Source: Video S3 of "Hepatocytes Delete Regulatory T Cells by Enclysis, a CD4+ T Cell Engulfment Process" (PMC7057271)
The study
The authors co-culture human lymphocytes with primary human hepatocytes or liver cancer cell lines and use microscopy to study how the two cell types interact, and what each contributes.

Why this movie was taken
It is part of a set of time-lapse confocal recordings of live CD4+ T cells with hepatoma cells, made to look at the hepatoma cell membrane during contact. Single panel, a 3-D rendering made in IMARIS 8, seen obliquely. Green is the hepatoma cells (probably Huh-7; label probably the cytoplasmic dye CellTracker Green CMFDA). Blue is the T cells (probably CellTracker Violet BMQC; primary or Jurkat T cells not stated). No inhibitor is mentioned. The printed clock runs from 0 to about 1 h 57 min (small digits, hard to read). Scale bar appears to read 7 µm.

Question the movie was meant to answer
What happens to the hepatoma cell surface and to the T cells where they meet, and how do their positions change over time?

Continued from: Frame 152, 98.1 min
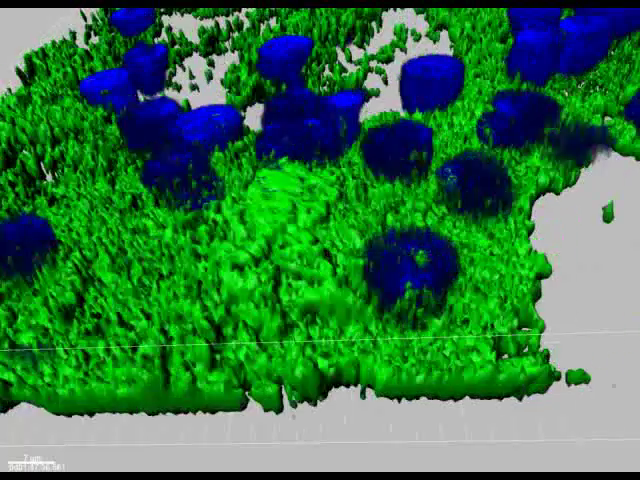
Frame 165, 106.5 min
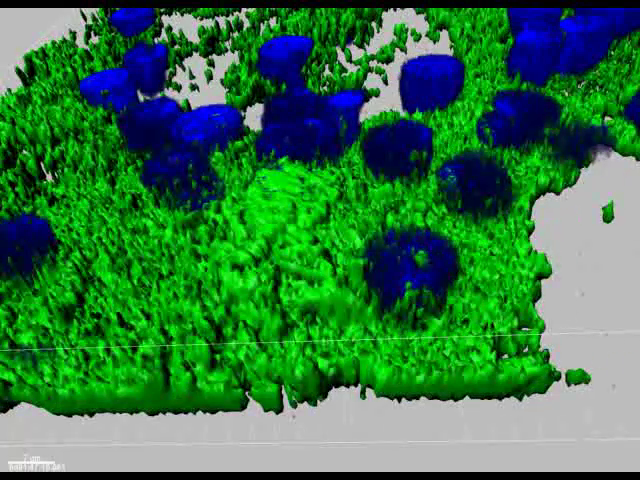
The cells did nothing new here. The smooth hepatoma patch, every T cell and the sheet's margins keep their place and shape, and the clock still appears to read about 1 h 47 min. This is almost certainly one recorded moment held on screen, so it cannot show whether the mound's subsidence continues.

The held view does fit an enclosed T cell. The remaining smooth hepatoma patch is still about as wide as a T cell and runs directly to the base of a T cell in the far-side cluster, with no rough strip between them. From above, that T cell could be mistaken for the embedded one slipping out. In the cross-section of this moment the two are separate: a T cell lies deep in the hepatoma cell with membrane around and over it, and other T cells sit higher, at the surface. Enclosure is therefore better supported than escape, although a narrow connection to the outside would be too small to see.

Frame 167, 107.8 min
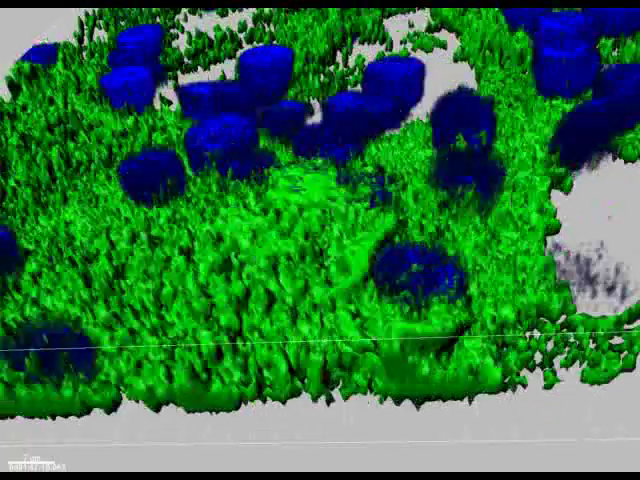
The hepatoma cell now appears to be building a cuff around a second T cell, the one near the sheet's front. In one recorded step of about 10 minutes, this T cell's visible height fell by roughly a quarter to a third while its width held. Hepatoma material beside it changed from rough to a smooth ridge on its interior side and a broad apron on its near side, close to where the imaged field ends. The first T cell had a similar cuff early on, so my idea of a response confined to that cell needs widening. Local actin assembly could raise the cuff, or the T cell may be burrowing in.

The smooth patch over the first T cell has shrunk further, yet in cross-section at about 1 h 57 min that cell still lies within the hepatoma cell, reaching its base, with hepatoma membrane around and above it. The speckled T cell signal beside the patch is therefore more likely a partly covered neighbour than that cell resurfacing.

The hepatoma sheet has also re-extended at its front corner as a perforated strip, probably thin protrusions, while an elongated T cell lies along the side margin, consistent with crawling.

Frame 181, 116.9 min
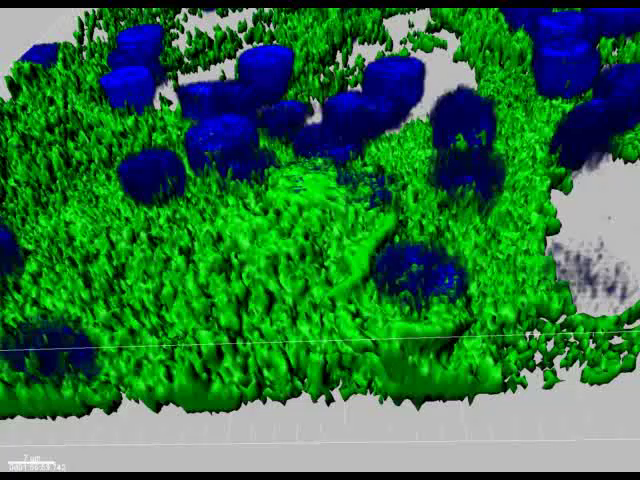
The cells did nothing new here: both T cell contacts, the neighbouring T cells and the hepatoma margin keep their shape and place. This is almost certainly the last recorded moment, at about 1 h 57 min, held on screen, so it cannot show whether either contact is still changing.

The held view shows fine streaks of T cell signal within the hepatoma cell's remaining smooth patch, as well as beside it. Those in the patch fit the first T cell lying just beneath the surface, and the cross-section of this moment agrees: a rounded T cell still occupies the hepatoma cell's depth, with hepatoma membrane around and over it. T cell signal has reached the hepatoma base at every recorded time from about 58 min, so it has been retained for about an hour. Whether it is sealed off, or alive, is not shown.

Around the second T cell, the smooth hepatoma ridge runs along the interior side and past the cell, with a dark groove between them, while the outer side stays rough. This cuff is therefore partial, either an early cup or membrane displaced by a burrowing T cell.

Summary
CD4+ T cells crawl over and between spread hepatoma cells, whose anchored sheet mostly keeps its place while its surface reshapes at certain contacts. Thirteen recorded moments, about 10 minutes apart, are each held on screen; clock times are approximate, with frame labels in brackets. The imaged volume cuts off the tops of most T cells, so companion views of the same recording are needed for depth.

One T cell sat in a ragged collar at 0 min. By 29 min (23.4) it had shifted along the sheet within a smooth hepatoma cuff. Cuffs rose, flattened and re-formed as it moved, and vacated surface turned rough. In cross-section, it first reached the hepatoma cell's base, in a membrane-lined pocket, by 58 min (53.9). From 1 h 8 min (59.1) to 1 h 18 min (70.1) the visible T cell face narrowed, with a brief widening at 1 h 28 min (85.1). Near 1 h 38 min (88.3) hepatoma membrane covered it, and the T cell was still inside at 1 h 57 min, when a partial cuff flanked a second T cell (107.8-116.9). Actin turnover beneath the hepatoma membrane probably drives this, but actin was not labelled.

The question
The movie and its companion cross-section answer much of this. At selected contacts, the hepatoma surface forms smooth ridges and collars around a T cell (23.4, 46.1), then a deep pocket (53.9) that closes over it (88.3). Most other T cells move and regroup without collars. The enclosed T cell travelled about 2-9 µm per step until 1 h 8 min, then about 1 µm or less per step until 1 h 38 min, as its pocket narrowed.

This supports enclosure by the hepatoma cell over escape or passage beneath it. It does not show complete membrane sealing, T cell survival or which partner drives entry. In other work, T cells can actively invade hepatocytes or be captured by ruffling hepatocyte membrane, and some captured T cells stay connected to the outside (PMC7247839).

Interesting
1. The cuff travels with the T cell while the surface behind it turns rough (0.0-53.9). The hepatoma cortex may assemble and disassemble locally. Confidence is moderate, because of the ten-minute gaps. Faster imaging with LifeAct in hepatoma cells only, with actin inhibitors applied to each partner separately, would test it.

2. The T cell reached the hepatoma base before its cover closed (53.9-88.3). Entry may therefore combine descent with a rim that closes late and can relax. Confidence is moderate for the order, low for the relaxation, since the top of the imaged volume could mimic it. A taller image stack, plus an impermeant dye added outside to show whether the pocket is still open, would help.

3. Neighbouring T cells mostly lacked collars, yet a second gained a partial cuff late (107.8-116.9). Uptake may need firm adhesion, long contact or a particular T cell state. Confidence is moderate for selectivity, low for cause. ICAM-1 blockade, contact-time tracking and T cell viability and activation markers would separate these.

